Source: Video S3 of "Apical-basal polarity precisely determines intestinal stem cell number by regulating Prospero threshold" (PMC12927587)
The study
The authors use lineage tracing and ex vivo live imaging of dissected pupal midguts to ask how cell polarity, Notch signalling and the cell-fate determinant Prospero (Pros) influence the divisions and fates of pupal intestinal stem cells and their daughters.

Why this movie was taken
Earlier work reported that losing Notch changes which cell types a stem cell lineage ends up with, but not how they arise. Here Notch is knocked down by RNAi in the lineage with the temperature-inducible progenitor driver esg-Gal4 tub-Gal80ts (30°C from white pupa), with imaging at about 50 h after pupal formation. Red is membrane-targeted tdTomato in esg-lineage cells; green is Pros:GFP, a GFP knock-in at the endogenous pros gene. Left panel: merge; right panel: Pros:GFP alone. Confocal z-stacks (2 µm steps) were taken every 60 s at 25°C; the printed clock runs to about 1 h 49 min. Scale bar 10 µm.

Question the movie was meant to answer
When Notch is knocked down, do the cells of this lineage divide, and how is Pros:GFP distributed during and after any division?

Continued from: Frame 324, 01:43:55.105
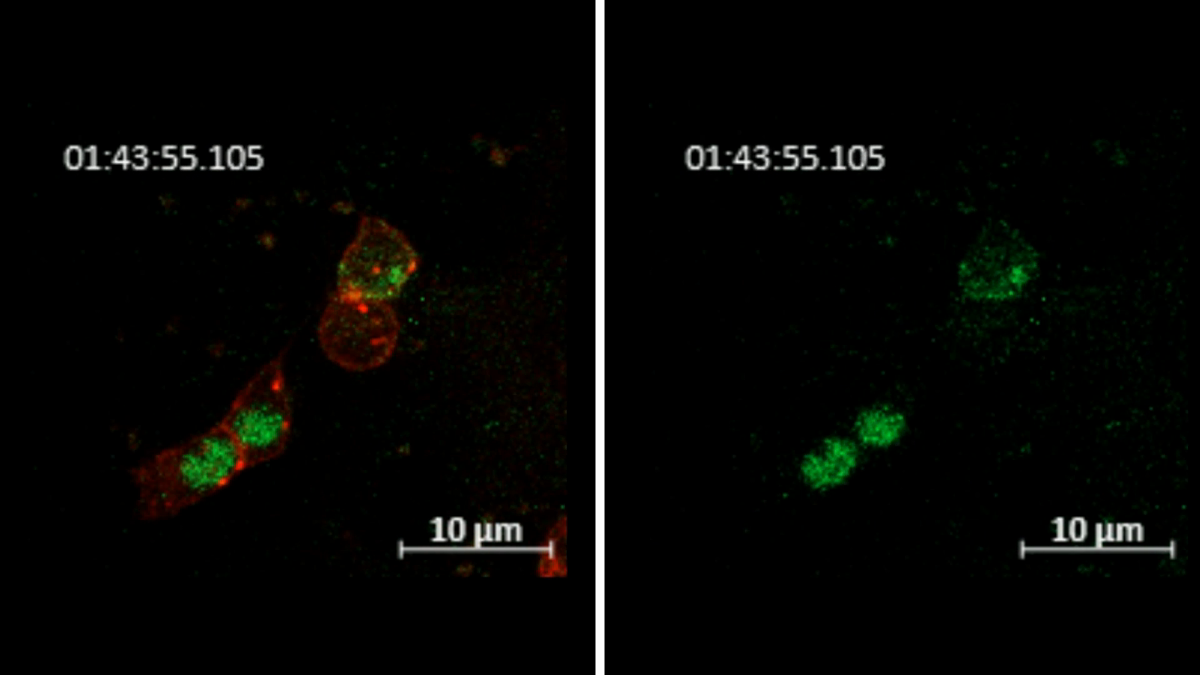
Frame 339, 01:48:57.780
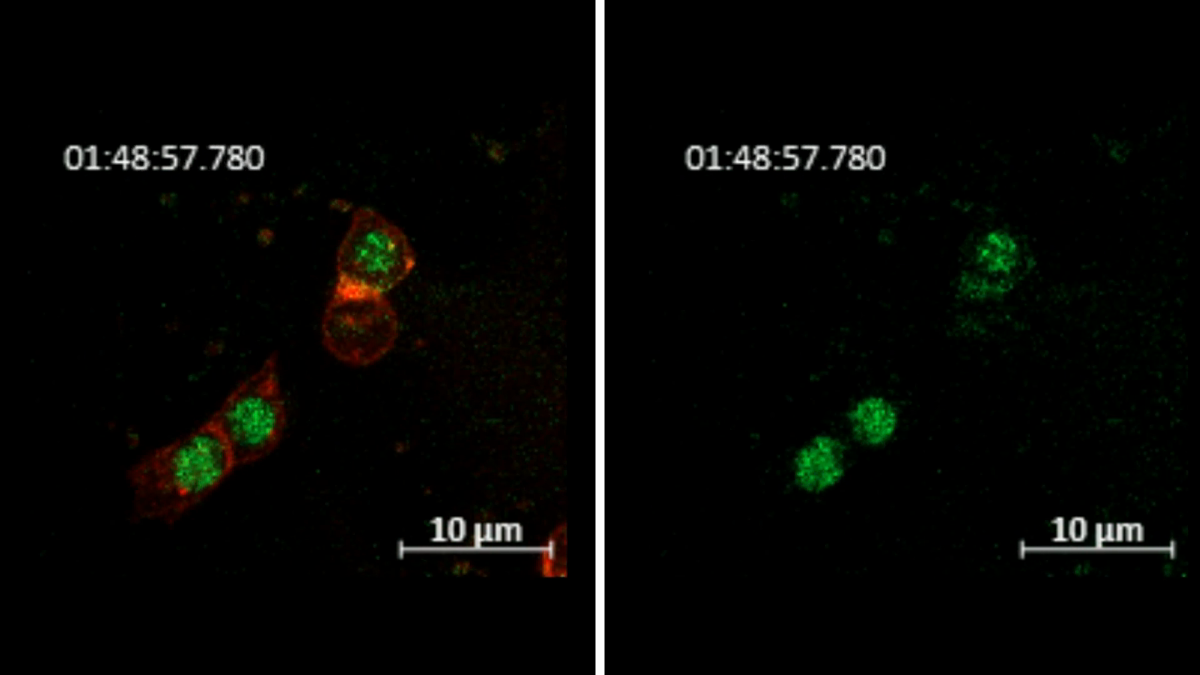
The asymmetric division finishes as the Pros-inheriting daughter moves Pros from its cortex into a nucleus. Until about 1 h 47 min, Pros:GFP is still spread through this cell and along its membrane, mainly on the side facing its new sister. At 1 h 48 min a rounded central signal emerges, and by 1 h 49 min it is a compact cluster, with some Pros left near the sister border. Release from the cortex and import into a reformed nucleus best explain such a fast shift. The patch at 1 h 44 min was transient, so it was not the start of this nucleus.

The sister stays round and close to background, with no Pros-filled nucleus. tdTomato brightens where the two meet, probably as they build a new contact. The earlier pair keep equal, nuclear Pros.

So under Notch knockdown this lineage still divides, once symmetrically and once asymmetrically for Pros. Whether the Pros-low daughter stays stem-like or later switches on Pros is not shown.

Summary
In the pupal midgut, a stem-lineage cell can pass Pros, which promotes enteroendocrine fate, to one daughter or both, depending on where Pros sits during mitosis. This pair, probably sisters, began with Pros strongly nuclear in one cell and barely detectable in the other. At about 43 minutes the Pros-high cell released Pros throughout its interior, most likely through nuclear envelope breakdown. It rounded, cleaved at about 69–70 minutes, and both daughters had Pros-filled nuclei by 77 minutes. The Pros-low cell gathered Pros toward the neck-side cortex from about 38 minutes, with a clear arc by 42–43, so it probably entered mitosis at nearly the same time. This domain turned slowly until it faced away from its sister. The cell cleaved at about 1 h 38–39 min, giving nearly all detectable Pros to the outer daughter, where Pros became compact and probably nuclear by 1 h 48–49 min. The two cells therefore handled the same protein differently in overlapping mitoses.

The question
Yes: both starting cells divide in this Notch-RNAi sample. The Pros-high cell has diffuse Pros during mitosis (1 h 06 min) and gives it about equally to two nuclei (1 h 32 min). The Pros-low cell holds Pros in a cortical domain (1 h 06 and 1 h 32 min) and segregates it to one daughter (1 h 49 min). The movie clearly answers both parts for these two divisions. It only partly explains the knockdown phenotype: knockdown strength is not shown, there is no control in this movie, and later fates are not followed. Unequal Pros inheritance can occur under this RNAi, but its frequency and independence from Notch remain untested.

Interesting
1. The cortical Pros domain turns before division. It starts beside the neck to the sister at about 38–43 minutes, lies at right angles to it at 46–60, and faces almost directly away by 93, a turn of more than 100° that looks gradual. The polarity machinery may be rotating its axis, as mitotic stem cells in the adult gut re-orient [PMC6277200]; whole-cell rotation or focus could contribute. The movement is fairly certain, its cause is not. Imaging Pros with aPKC or Par-6 and a spindle marker in 3D would test this.

2. The asymmetric mitosis seems slower: about 55 minutes from clear cortical arc to furrow, against about 26 from Pros release to furrow in the other cell. Pros also returns to a nucleus later, about 9–10 minutes after the furrow against about 4–7, perhaps because it must first leave the cortex. Adult gut stem cells average 43 ± 11 minutes in mitosis [PMC6277200]. The starting points differ and this is one example each, so confidence is moderate. A delay in spindle orientation or checkpoint signalling, or imaging stress, could explain it. Histone and tubulin markers in many divisions, with controls, would test this.

3. A membrane tether links the cells through much of mitosis and is lost only as the Pros-low cell starts to furrow. It may be a residual adhesion or a retraction fibre. Pros ends up roughly opposite it, but began close to it, so if the tether orients polarity it does so slowly. The tether is clear, its function speculative. Laser cutting or E-cadherin knockdown would test it.

